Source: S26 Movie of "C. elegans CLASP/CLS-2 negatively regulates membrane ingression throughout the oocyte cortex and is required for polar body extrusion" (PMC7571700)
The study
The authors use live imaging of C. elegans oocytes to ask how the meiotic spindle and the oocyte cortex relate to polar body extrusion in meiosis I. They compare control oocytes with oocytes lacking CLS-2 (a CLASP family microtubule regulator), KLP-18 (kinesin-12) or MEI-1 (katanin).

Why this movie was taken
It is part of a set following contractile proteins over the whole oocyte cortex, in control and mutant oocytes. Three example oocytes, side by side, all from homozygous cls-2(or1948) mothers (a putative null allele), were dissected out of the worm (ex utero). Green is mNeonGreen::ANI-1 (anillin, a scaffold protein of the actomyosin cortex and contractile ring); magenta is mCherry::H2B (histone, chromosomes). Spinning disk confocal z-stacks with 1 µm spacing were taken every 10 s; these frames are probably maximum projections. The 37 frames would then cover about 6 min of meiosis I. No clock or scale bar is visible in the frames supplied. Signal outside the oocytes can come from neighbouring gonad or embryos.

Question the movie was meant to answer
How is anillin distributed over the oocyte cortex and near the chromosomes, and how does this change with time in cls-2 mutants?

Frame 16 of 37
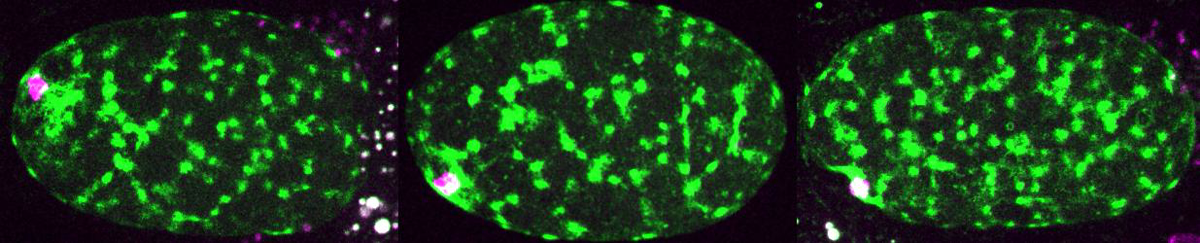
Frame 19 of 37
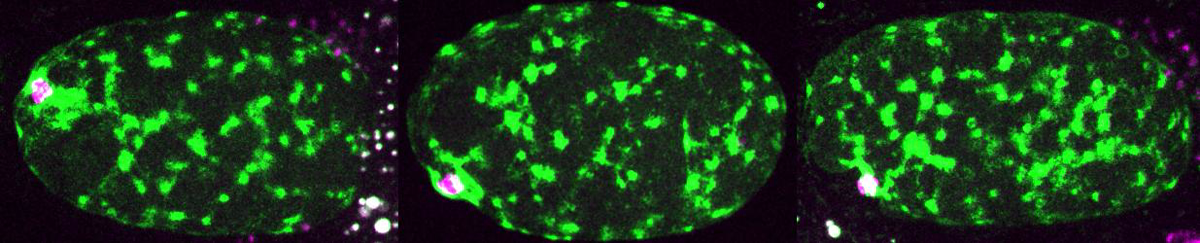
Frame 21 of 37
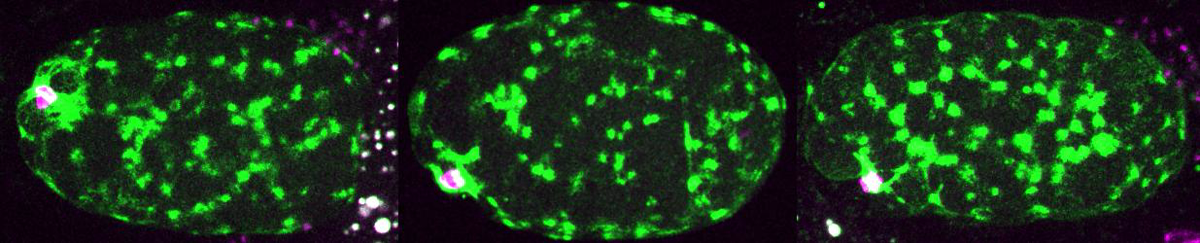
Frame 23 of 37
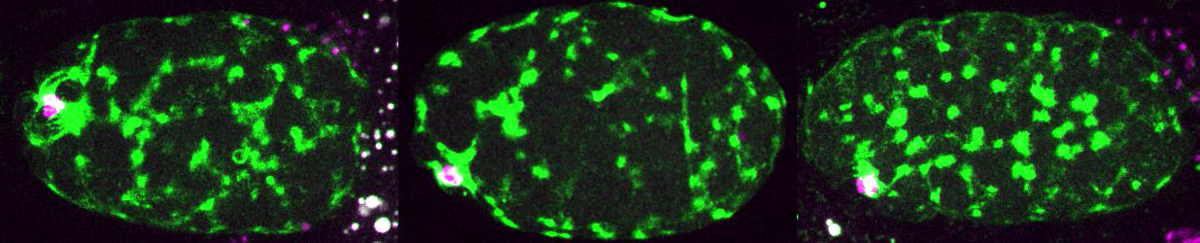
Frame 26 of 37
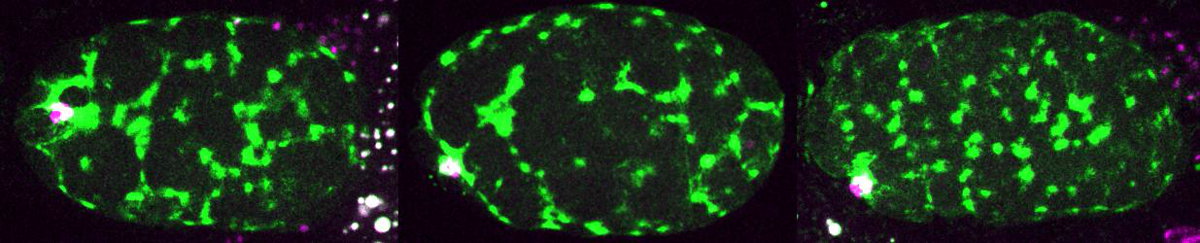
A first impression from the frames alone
A persistent ANI-1 loop, roughly polar-body sized, forms beside the chromosomes: possibly a ring closing at the wrong place. Frames: an ANI-1-poor pocket is visible beside the cluster by about frame 16. Strands arch around it by 19-22, merge into a thick border by 25-26, and the loop stays for about 2 min. It breaks open and collapses into the mass around the chromosomes at 33-35. Nearby patches and bars last only tens of seconds, so this structure is unusually durable. Its empty centre holds no H2B. Established: the meiotic ring normally assembles over the spindle and closes around the outer chromosome set. Inference: the notes read the loop as a pleat around a bulge, but it could be a contractile ring assembled off-centre because the cls-2 spindle cannot position it. The ring would then act on empty cytoplasm and fall apart. The middle oocyte's chromosome-free blister could be a variant of the same error.

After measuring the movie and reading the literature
An anillin loop forms beside the egg's chromosomes
In one mutant worm egg of three in the movie, anillin outlines a small chromosome-free pocket beside the chromosomes for about two minutes; it is more likely part of this mutant's known abnormal furrows than a second, misplaced division ring, but the movie cannot settle it.

An oocyte in meiosis I pinches off a polar body with a contractile ring laid over the spindle, while the rest of the cortex also contracts and folds. In cls-2 mutants both go wrong. The question was whether an anillin loop beside the chromosomes is a ring built in the wrong place.

What is missing comes first: this movie is a projection without membrane or myosin markers, so whether the loop is a flat ring, a fold or an overlap of depths is untested.

The loop itself is real, in one of three oocytes. A dim pocket appears from frame 14, its border closes at frame 21, stays largely bright to frame 32 and opens at 33: 12 frames, about two minutes. No histone signal is seen in the centre, and the area falls from 503 to 268 px2. None of 81 other pocket tracks in nine oocytes was scored in more than 5 frames, and a relaxed scan of the six anillin oocytes agrees. The scans miss large beaded arches.

The most likely reading, about 55%, is a bulge rimmed by the spindle-associated furrow and its neighbours. The loop shares a wall with the anillin mass at the chromosomes, continues into a cortical arm, moves with the chromosomes (r = 0.99 and 0.95) and goes when cortical anillin dissolves. Two of three controls show, by eye, empty arches joined to the ring. Membrane-marked cls-2 oocytes show rounded loops beside the chromosomes.

Evidence against this reading: no control of three has a closed lasting loop; the loop shrinks as a ring would; and an apparent furrow in the outline next to it proved largely threshold-dependent, so I no longer use it.

A lopsided fragment of the single ring is next (25%), since 10 of 10 cls-2 oocytes had fragmented anillin rings. A separate misplaced ring gets 12%: neither of two rotated cls-2 oocytes shows a second ring, and two cls-2 oocytes that did extrude a polar body have myosin-edged empty pockets near the chromosomes. Those also show that myosin can line such pockets. Overlap or chance gets 8%.

The source paper prints this oocyte, loop included, in Fig 6D, without comment in the passages read, and reports furrows to one side of the chromosomes. S18 Fig shows bulges or pockets in other cls-2 oocytes. A 2023 follow-up describes the ring as part of a larger contractile network. Searches found no empty misplaced meiotic ring in this worm. What is new is the measured history of one loop; interest is modest.

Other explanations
1. Part of the one meiotic ring, fragmented and lopsided, with chromosomes in its wall: about 25%. FOR: fragmented ANI-1 rings in 10 of 10 cls-2 oocytes; one-sided bands in Fig 5A/S20; loop travels with the chromosomes. AGAINST: a second faint lobe at the chromosomes' outer side (frames 21-27) fits an attempted polar body better, though its closure was unstable when measured.
2. A separate ring in the wrong place (first reader): about 12%. FOR: polar-body size, 12-frame life, shrinking, empty centre, no control equivalent. AGAINST: not free-standing; 0 of 2 rotated cls-2 oocytes show a second ring, a small sample; two cls-2 oocytes that did extrude a polar body have myosin-edged empty pockets by the chromosomes (S16 Fig rows 2-3, single time point), so such pockets need not mark a lost ring. Those pockets also cut the other way: they show that myosin can line them.
3. Overlap of structures at different depths, or chance meshwork: about 8%. AGAINST: no other pocket exceeds 5 scored frames.
The middle oocyte's blister has no comparable closed thick rim; nothing links it to ring misplacement.

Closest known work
PMC7571700 (source, opened): same oocyte printed; fragmented rings, furrows beside the chromosomes, more cortical furrows. What is left as new: the timing, 12-frame durability, shrinkage and co-movement of one closed loop.
PMC10569601 (follow-up, 2023; opened by keyword): nearest other paper. Its abstract says the ring forms within and stays part of a larger contractile network, which fits a loop joined to the ring; no ectopic ring in the passages returned.
PMC3179692 (mouse polar body extrusion; not opened, search text only): cap and ring tied to chromosomes.

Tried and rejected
Fixed-threshold pocket scan: failed its positive control (loop scored in 2 isolated frames); discarded. Outline recession as evidence for a furrow: did not hold across thresholds; dropped as support. Relaxed scan: still did not detect the large control arch visible by eye, so the control arches are a visual, not measured, finding. Lower-left lobe: closure unstable, ring identity not claimed. File s044 is dim, so its null is weak.

